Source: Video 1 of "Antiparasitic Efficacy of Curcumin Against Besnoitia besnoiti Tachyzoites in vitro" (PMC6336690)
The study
The authors expose freshly released tachyzoites of B. besnoiti, an intracellular parasite of cattle, to curcumin (1-8 µM) and test their viability, motility, invasion of bovine endothelial cells and proliferation.

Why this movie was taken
It belongs to the motility test. Tachyzoites were incubated for 90 min, washed twice, and recorded in 12-well plates on an inverted microscope; no fluorescent marker is described. Left panel: control (the label does not say whether plain medium or DMSO solvent). Right panel: 8 µM curcumin. The small bodies are tachyzoites; the large bright object at the top of the right panel is not identified. A white circle is overlaid on each panel; its purpose is not explained. Fields were recorded for 2 min each and scored for any movement, longitudinal gliding, twirling and helical gliding. The movie has no clock or scale bar, and its playback speed is not stated. The left panel is black by the last frame, while the right still shows an image.

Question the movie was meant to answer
Do tachyzoites exposed to 8 µM curcumin move differently from control tachyzoites, and in which types of movement, if any?

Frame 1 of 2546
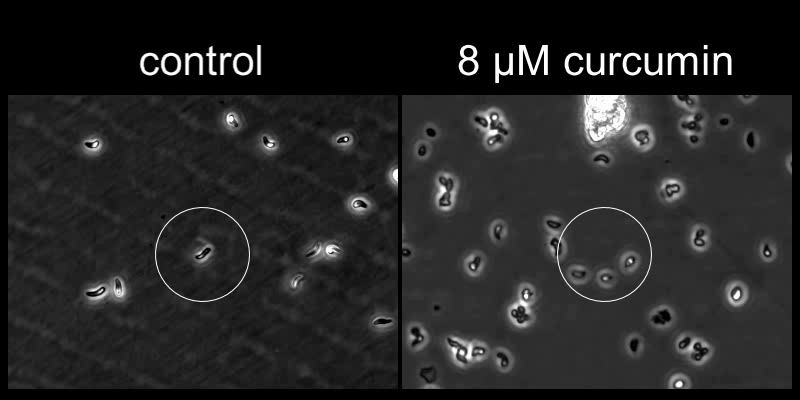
Besnoitia tachyzoites are crescent-shaped cells that must move under their own power to reach and enter a host cell, since they have no cilia or flagella in use. In related parasites such as Toxoplasma, calcium signals trigger the micronemes to secrete adhesins. Myosin A, anchored in the inner membrane complex beneath the plasma membrane, then drives actin and the attached adhesins rearward, pushing the cell forward. The cell's curvature and its spiral subpellicular microtubules help turn that force into helical gliding, or into twirling when the cell stands on its posterior end. The experiment asks whether 90 minutes in curcumin weakens any of these movements.

At the start, the control tachyzoites are mostly single or paired, and several keep the slender, curved shape that suits gliding, including the one inside the circle. Some are seen with doubled outlines, which could reflect tilt or movement blended between frames. The curcumin-exposed tachyzoites are more numerous, often clustered, and many look shorter or rounder, with a few uniformly dark. This may mean stress or damage, but viewing angle, crowding and clumping during washing could also explain it. One frame cannot show who is moving, and phase contrast alone does not establish who is alive.

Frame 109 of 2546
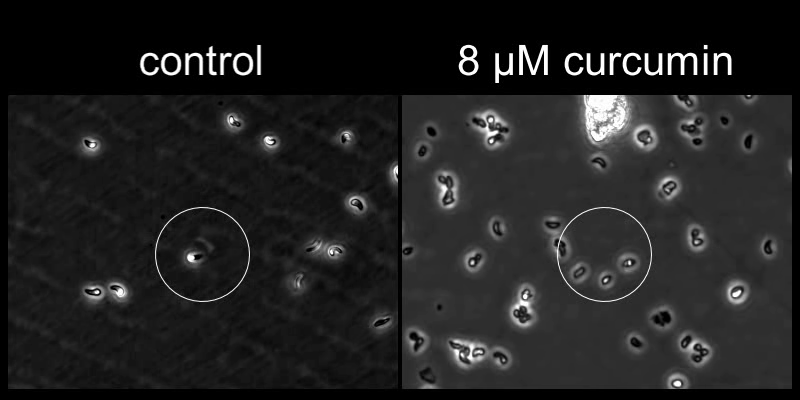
The circled control tachyzoite has begun to move under its own power, probably starting a helical glide. Its profile changes from nearly straight to a clear crescent, as expected if a curved cell rolls about its long axis. It then advances roughly half a body length along that axis, and by the end one pole is bright and the body foreshortened, so it has probably tipped up from the substrate. Myosin A pulling on adhesins along a spiral path could produce this combined roll and advance. The displacement is still too short to separate a glide from a pivot.

Other control cells turn almost in place, most clearly the one near the upper right, which swings from lying sideways to upright. This could be weakly attached motor activity or passive tumbling. In curcumin, several tachyzoites also tilt or shift slightly, including one in the circle, but none clearly travels. These small changes resemble passive rocking, so loss of motility cannot yet be concluded.

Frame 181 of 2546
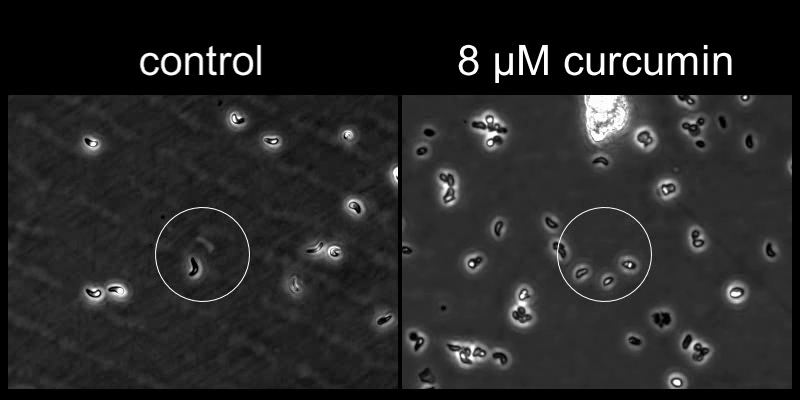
The circled control tachyzoite completes the flip and the half-roll of a helical gliding cycle. It lowers its raised body onto a heading roughly across its former axis, so the bright, foreshortened pole gives way to a full crescent. The crescent then straightens and curves the opposite way, as a rigid curved cell does when it rolls roughly half a turn about its long axis. It also gains about 0.6 of a body length, moving the same way throughout, although part of that is the body lying down. In Toxoplasma, helical gliding repeats a half-roll, a lift of the apical end and a flip back onto the substrate (PMC3906025), so myosin A is probably pulling adhesins along a spiral path here. The faint arc behind it stays fixed and was there from the start: perhaps a deposited trail or an image-processing ghost, but not a moving parasite.

Several other control cells tilt or roll in place. In curcumin, the tachyzoite just outside the circle's upper left swings from transverse to oblique, and one within it settles onto its side, but neither travels. Curcumin-exposed cells therefore still reorient; whether by weak motor activity or passive drift is unresolved.

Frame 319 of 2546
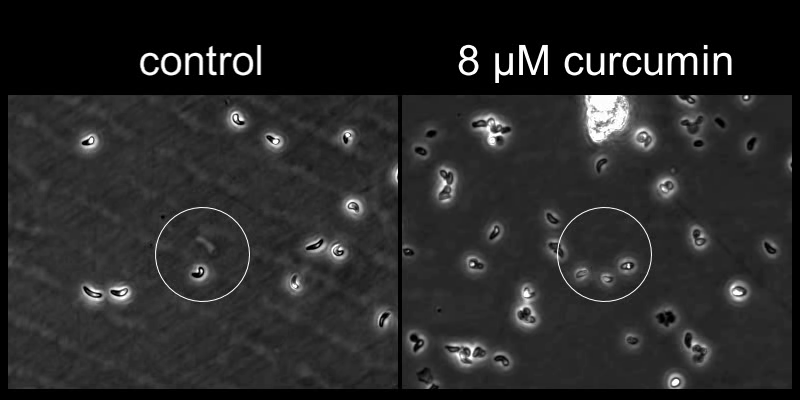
The circled control tachyzoite lifts and flips a second time, so it is probably in a bout of helical gliding. Its crescent, already rolled over, tips up on one bright pole, then comes down roughly across its former axis and swings round before foreshortening into a hook. It covers about 1.4 body lengths along a bent path, although the change of direction leaves it only about half a body length from where this interval began. Two successive rounds of roll, lift and flip, with travel in each, are what Toxoplasma does when it glides helically; Brownian tumbling would not be expected to carry one cell so far and so steadily while its neighbours stay put. Advance per cycle is short, so grip on the substrate may be poor.

Elsewhere in the control, the upper-right tachyzoite drops from upright to an arch, then swings to a new angle and stays there. Others tilt or roll without travelling.

In curcumin, the tachyzoite below the large bright object turns from transverse to nearly upright in the plane, while the three within the circle hold their places. Reorientation therefore persists under curcumin, by weak motor activity or drift, but I see no repeated cycle or directed travel like that of the circled control cell.

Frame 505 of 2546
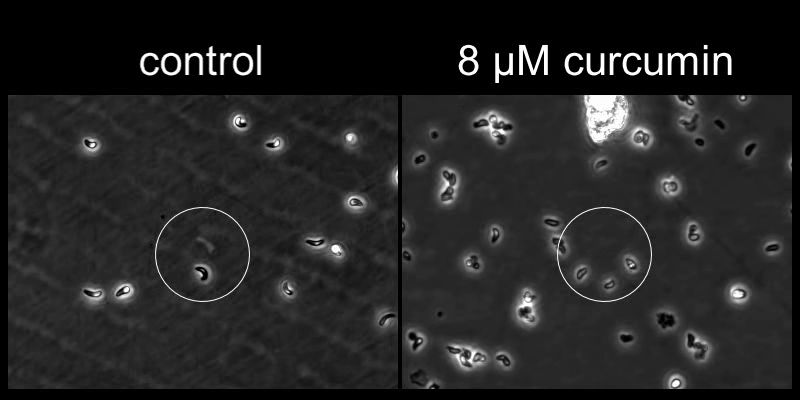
Most tachyzoites in both groups now change posture without travelling, and the circled control cell has paused its glide but not its turning. Its hooked body swings steadily counterclockwise through roughly a quarter turn almost in place and settles into a fuller crescent, with no repeat of the lift-and-roll cycle. A one-way turn with a shift of only about a seventh of a body length could come from weak motor torque at a partial attachment. Near the upper right, another control cell rises until it is seen end-on and stays so. That is the posture for twirling, but standing on one pole is not spinning, and no spin is evident.

Under curcumin, the three circled cells, which previously held their places, now turn on the spot. The cell just outside the circle's upper left swings from oblique to transverse, while several clumps barely shift.

Uneven turning among neighbours argues against bulk flow alone, but weak motor torque or Brownian rotation of loosely attached cells could explain it in either group. In travel, the circled cell is for now no different from the curcumin-exposed cells.

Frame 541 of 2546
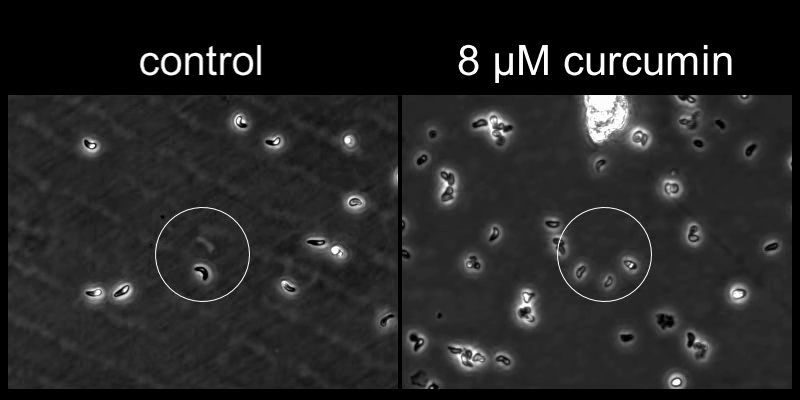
Tachyzoites in both groups keep turning on the spot and none glides, so this short interval does not separate curcumin from control. To the right of the control circle, one crescent swings gradually from steep to oblique and its curve opens out, as a loosely held cell would if it pivoted while rolling slightly. The left cell of the pair at lower left brightens at one end, probably because it is tipping off the substrate. The circled cell turns only slightly, and the end-on cell near the upper right remains upright without an evident spin, so twirling is still unsupported.

Under curcumin, the lowest circled cell turns from nearly transverse to steep, and the cell below the large bright object changes from an oblique body to a hook, probably by rolling. Most of the clumped cells barely shift. Slow, unrepeated turns like these fit Brownian rotation at least as well as weak myosin-driven torque, and would count only as "any movement", not as gliding.

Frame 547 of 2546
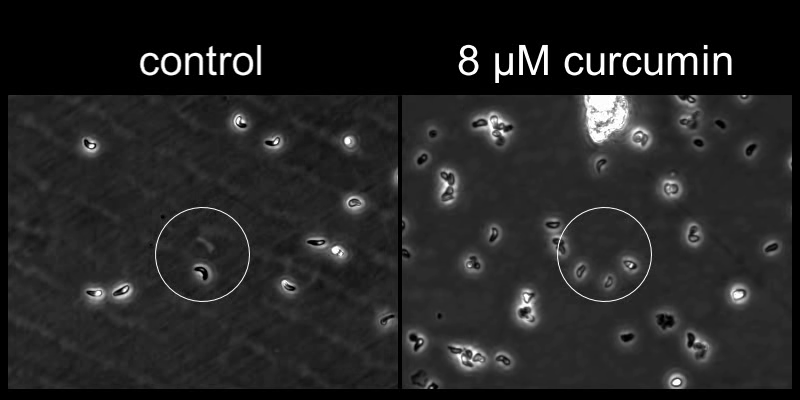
Tachyzoites in both groups hold position and posture over these few frames, with no glide, roll or tip-up beginning. The circled control cell keeps its hooked crescent and heading. Near the upper right, the end-on cell keeps its bright pole on the same side of its halo, so it shows no sign of the spin that twirling would require. Under curcumin, the three circled cells and the clumps also stay put.

The turns noted earlier are therefore slow on this scale or come in bouts separated by pauses. Apicomplexan gliding is often intermittent, so stillness in the control does not mean that its motor has failed. Equally, stillness under curcumin cannot yet be credited to the drug. With the playback speed unknown, an interval this short does not separate the two groups.

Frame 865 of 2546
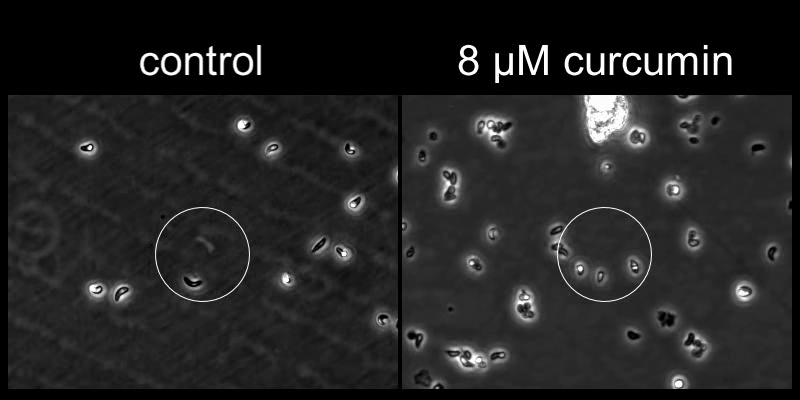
The circled control tachyzoite now makes the most sustained directed movement so far, probably a tight circular glide. Its crescent stays flat and turns counterclockwise through about 210 degrees, with no reversal, continuing the turn it began slowly before. Its concave side keeps facing roughly the same point while the body travels around it, covering about 1.4 body lengths of arc and ending about 0.9 of a body length away. A curved cell travelling along its own arc does this, probably with myosin A pulling adhesins rearward on one flank; Toxoplasma tachyzoites lying on one side also circle counterclockwise (PMC3906025). Brownian rotation would more often reverse, and a one-sided pivot would not carry the whole body this far. The arc left behind stays fixed.

The end-on control cell at upper right swings its dark end slowly through less than half a turn and then lies down into a crescent. That is well short of a revolution, and it runs counterclockwise, whereas Toxoplasma twirls clockwise, so twirling is weakened further. Other neighbours tilt or turn without travelling.

Under curcumin, the cell below the large bright object tips nearly end-on, and others, including the circled three, tilt or turn modestly. None circles. One gliding control cell suggests a difference, but does not establish a drug effect.

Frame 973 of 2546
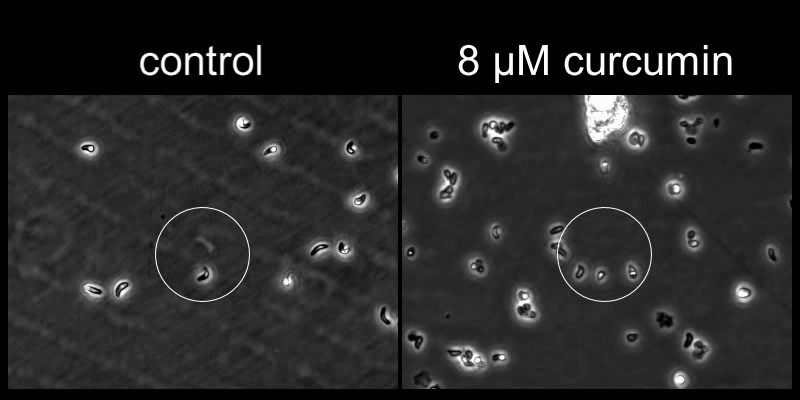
The circled control tachyzoite switches from its circular path back to the roll, lift and flip of helical gliding. Its crescent straightens into a slight S, then reappears curved the opposite way, as a rigid, twisted cell does in a half-roll about its long axis. One pole then brightens as it tips up, and the body comes down on a much steeper heading. Over the cycle it shifts more than four-fifths of a body length, partly along its axis. In Toxoplasma, helical gliding couples such half-rolls to forward advance, and one cell can switch between gliding modes within minutes (PMC11631758), so this sequence strengthens an active, myosin-driven reading over Brownian tumbling.

Other control cells mostly settle or turn: the left cell of the lower-left pair lies down, and the long cell right of the circle gains a curve as it swings, probably by rolling.

Under curcumin, the leftmost circled cell also lies flat and several others tilt or rotate, but none completes this sequence or travels. The contrast in travel rests on one control cell.

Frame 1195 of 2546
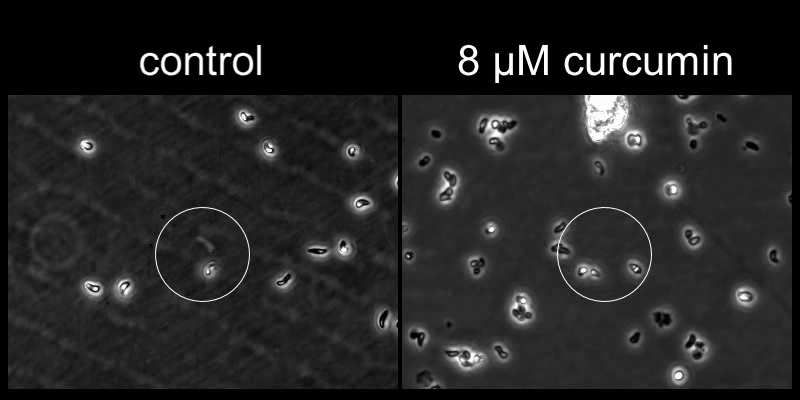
The circled control tachyzoite repeats the roll, lift and flip in quick succession but gains little ground. Its crescent rolls over into an arch, tips up on one bright pole, flips, rises end-on, drops to a new heading and rises again, lifting three times in all. It travels more than two body lengths along a path that doubles back, and ends only about a third of a body length away. These are the movements of helical gliding without its forward progress: the motor is probably still producing torque, while adhesion too brief or too patchy prevents advance. By the end the fast cycles have stopped and the cell holds a partly raised posture.

A second control cell, right of the circle, lies down from its raised pose, straightens, bends into a slight S and turns oblique in place, so marked rolling is not confined to one cell. The long crescent beside it straightens slowly, as expected from a gradual roll.

Under curcumin, the cell below the large bright object lies down, another tips end-on, and two circled cells come nearly into contact, probably by drift and turning. None glides or repeats lifts in this way.

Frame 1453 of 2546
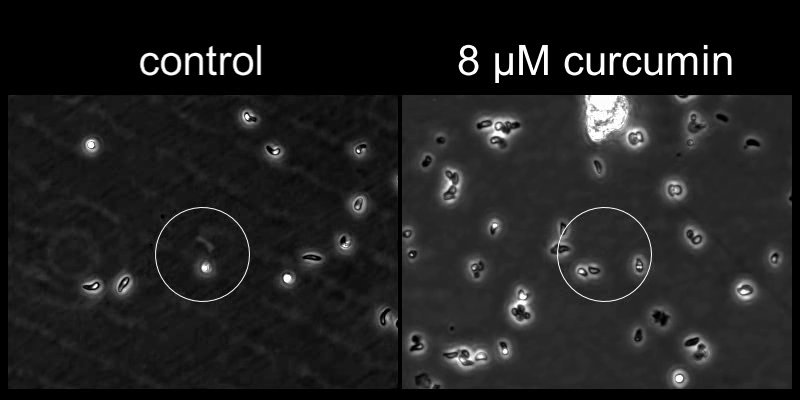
The circled control tachyzoite has ended its bout of travel, while several control cells rise onto one pole or come back down. The circled cell tips up gradually and ends nearly end-on, moving only about a quarter of a body length overall, no more than its neighbours. Its earlier bursts were therefore bouts of activity, not its constant state; loss of traction or a resting motor could end one. The cell to its right first swings slowly from oblique to upright in the plane, then curls into a crescent and quickly tips end-on. The long crescent beside it foreshortens, hooks, and then lies flat again, while two cells near the upper right rise briefly and come down on new headings.

One-pole attachment with myosin torque on the rest of the body would explain these cycles. Lifting a body probably denser than the medium also makes purely Brownian tumbling less comfortable, though not excluded. Standing up could precede twirling, but no spin is evident.

Under curcumin, the right-hand circled cell steepens, another circled cell lies down, and a cell above and right of the circle loses its end-on look; the clumps barely change. Curcumin-exposed cells therefore still change posture, but less extensively here. In this interval the difference is in non-gliding movement rather than gliding.

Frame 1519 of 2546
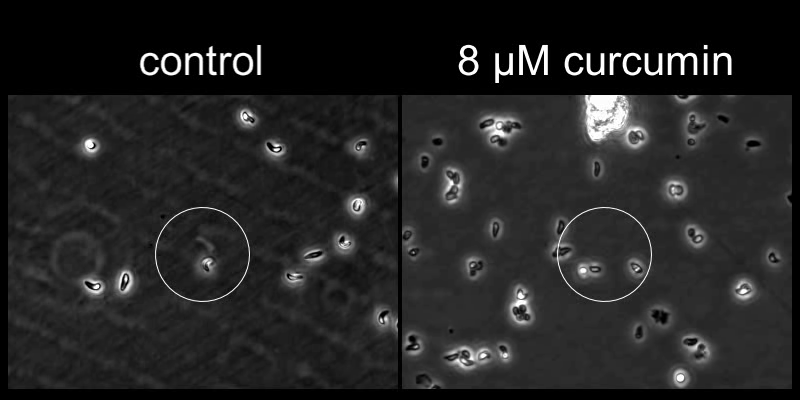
Two control tachyzoites come down from their one-pole stance, ending a bout of standing without visible twirling or gliding. The circled cell tips over first and then holds a hooked, still partly raised crescent. The cell to its right stays end-on a little longer, then lowers steadily into a flat crescent on almost the same spot. Loss of the polar attachment, followed by settling under gravity, would suffice, so lying down is weaker evidence for myosin activity than rising. A nearly vertical body could also hide a spin, so twirling is unsupported rather than excluded. The long crescent beside them turns slowly and slightly in place.

Under curcumin, the left circled cell becomes nearly end-on, the right one swings from steep to oblique, and a cell to the upper left of the circle lies flat. Because a curcumin-exposed cell also rises, the lifting I cited last time as a sign of motor torque does not cleanly separate the groups. The remaining contrast is in extent, with no gliding in either.

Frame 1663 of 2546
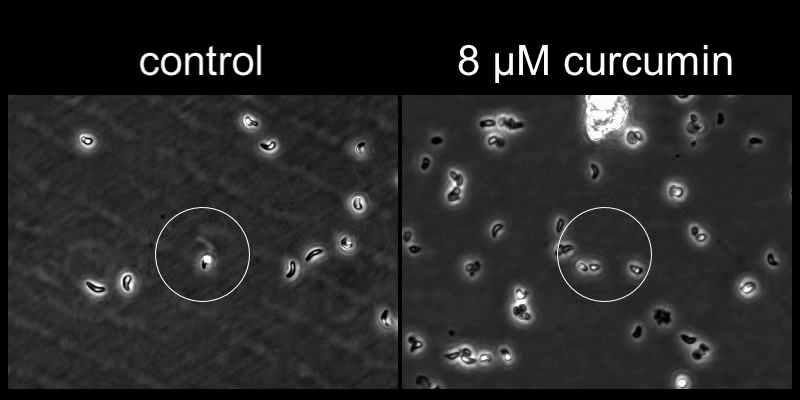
A second control tachyzoite, just right of the circle, now completes the full lift-and-roll sequence, so this behaviour no longer rests on the circled cell alone. Its flat crescent first reverses curvature, as in a half-roll, then tips abruptly onto one pole and drops back on a much steeper heading, where it stays. The lift and landing are far quicker than the slow turning of its neighbours, which favours a burst of myosin-driven torque with one pole attached, although a sudden detachment remains possible. It gains about a third of a body length, so this is at most a single, poorly advancing helical cycle and not a clear twirl.

The circled control cell holds its hook, then rises onto one bright pole and remains there. The long crescent regains its curve slowly, probably by rolling, while the leftmost cells settle.

Under curcumin, the left circled cell gradually lies down, and others roll or turn modestly, but none shows this rapid sequence. With no cell travelling in either group now, the contrast is strongest in fast posture changes.

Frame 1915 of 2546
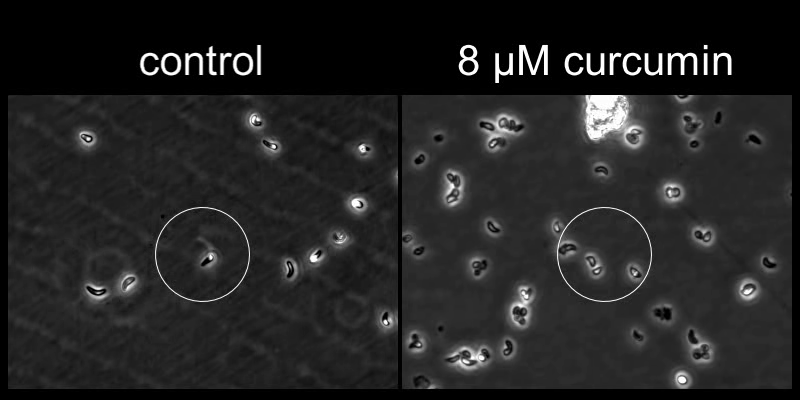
The control tachyzoites have slipped back into slow turning. The circled cell lowers partway from its near end-on stance, then sways on the spot: its dark end swings oblique, steepens and swings oblique again, while the bright pole stays near the same place. A cell held near one pole would do this, but reversing instead of completing turns argues against twirling and fits Brownian wobble as well as weak myosin torque. The cell just right of the circle stays put after its earlier fast sequence, changing curvature only gradually. The long crescent beside it and a cell at far right tip up, and one of the lower-left pair rolls and turns obliquely.

Under curcumin, the two left circled cells meet, stay together and turn from side by side to a steep diagonal; contact or weak surface stickiness could suffice. The cell below the large bright object swings from upright to a transverse arch.

Both groups therefore reorient to a similar extent without gliding, so the fast-burst contrast I stressed last time is episodic and rests on few cells.

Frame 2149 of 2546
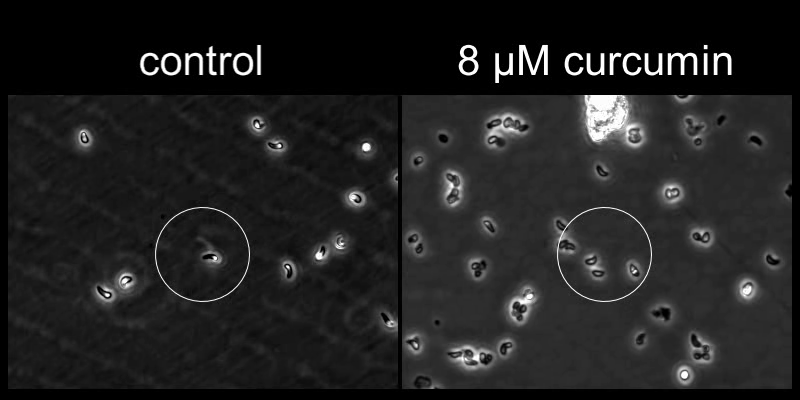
Tachyzoites in both groups continue to pivot and tilt near their places, with no clear glide. The circled control cell first swings from oblique to transverse while its bright pole stays almost fixed. It then lengthens as its raised body comes down, and finally arches. A cell held near one pole and slowly losing its lift would do this, by weak myosin torque or simply by settling.

Near the upper right, the end-on control cell wobbles without a consistent revolution, then opens into a crescent as it lowers, so another long stance passes without evident twirling. The cell above it alternates between tilted and end-on, and the lower-left pair draws closer by roughly half a body length, probably through turning and drift.

Under curcumin, the cell left of the circle foreshortens onto a bright pole and then lies down again, while the cell below the large bright object swings from a transverse arch to oblique. Most clumps barely change. This lift-and-lower sequence under curcumin further weakens lifting as a control-specific sign of motor activity.

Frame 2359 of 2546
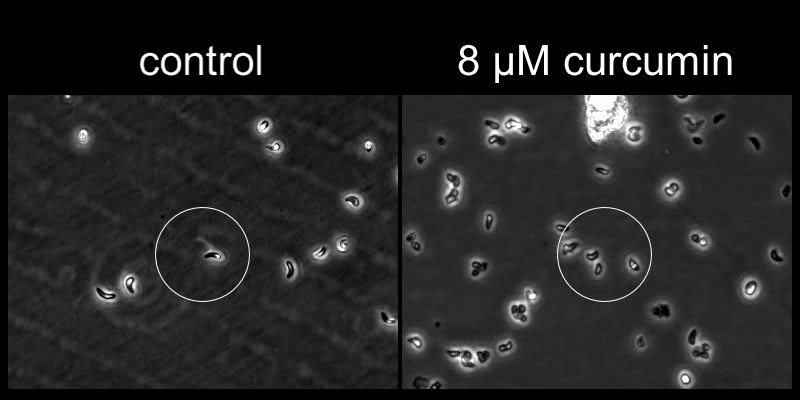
The circled control tachyzoite nods on the spot, as a cell hinged at one pole would. Its bright pole intensifies as the body foreshortens, fades as the body lies flat into a crescent, then brightens and fades again, while the dark end and the heading hardly change. Weak, intermittent myosin torque or Brownian wobble could do this. Because the raised end probably brightens as it leaves focus, the cell is more likely held by its dark end, so my earlier phrase "rises onto one bright pole" was too specific.

Other control cells reorient: the lower-left pair rolls and turns, the left cell lying out into a long crescent. Near the upper right, the cell that was lowering dips between hook and flat crescent.

Under curcumin, the lower of the two paired circled cells turns from transverse to steep, and the cell below the large bright object turns from oblique to transverse. None travels. Both groups show "any movement"; neither shows a glide or clear twirl here.

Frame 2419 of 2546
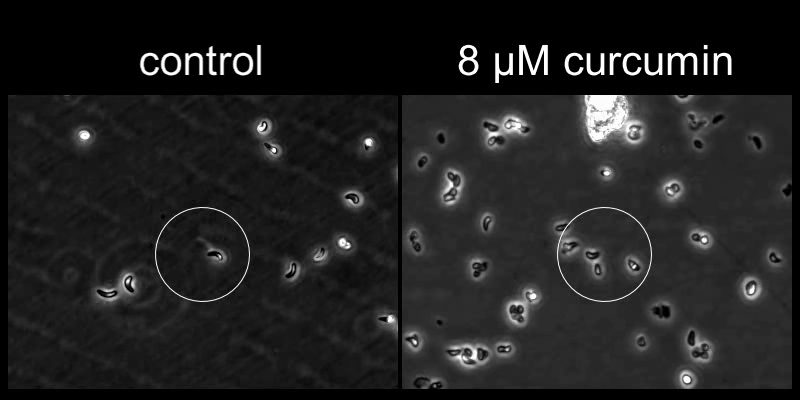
Tachyzoites in both groups still pivot, roll and tip without gliding, and a fairly quick lift now occurs under curcumin too. The curcumin-exposed cell below the large bright object lies transverse, then foreshortens abruptly onto a bright end and stays nearly end-on. The cell left of the circle lifts one end briefly and lies back down as a crescent, while the three central circled cells barely move. Fast lifting alone is therefore not specific to the control, as my frame 1663 note implied, although the complete lift-and-roll sequence has still been seen only there.

In the control, the circled cell lies flat and turns slightly. The cell to its right swings from steep to oblique in a short step, its curve changing as if it also rolled. Near the upper right, a partly raised cell turns steadily through less than a quarter turn, too little to call twirling.

Brief myosin-driven torque at a partial attachment could explain these movements, but so could loosening of that attachment with Brownian motion.

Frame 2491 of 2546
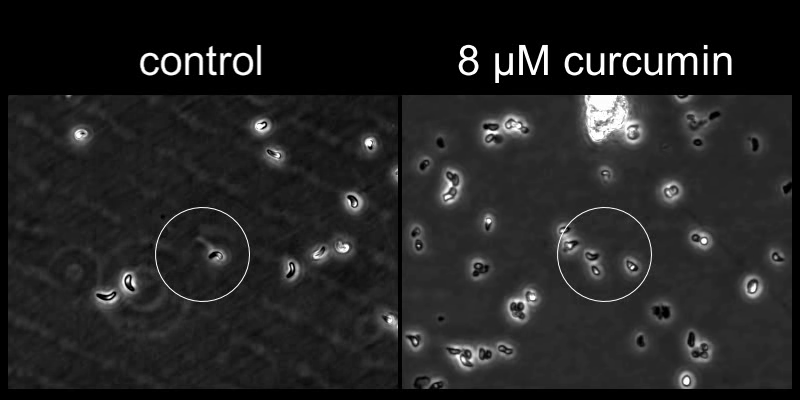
Tachyzoites in both groups keep tipping, lowering and pivoting almost on the spot, with no glide and no full spin. In the control, the cell midway down the right side turns steadily one way, from a transverse arch to a steep crescent, without travelling. Myosin torque about one attachment could do this, but the turn is well short of a revolution, so it is not clear twirling. The end-on cell below it lowers until its curved body shows, while the circled cell only becomes slightly more hooked.

Under curcumin, the cell below the large bright object comes down from its end-on stance, so its earlier abrupt lift was brief. The cell left of the circle foreshortens onto a bright end, and the one at the circle's upper-left edge also tips; most clumps barely change.

Lifting and lowering are thus shared by both groups, and over the footage so far a typical single cell shifts only about an eighth of a body length per 100 frames in either, much as passive wobble would give. What still favours the control is the circled cell's earlier bouts of probable helical and circular gliding, and its neighbour's one rapid cycle. No curcumin-exposed cell did the same, but one gliding cell in one field is thin evidence that the drug removed gliding.

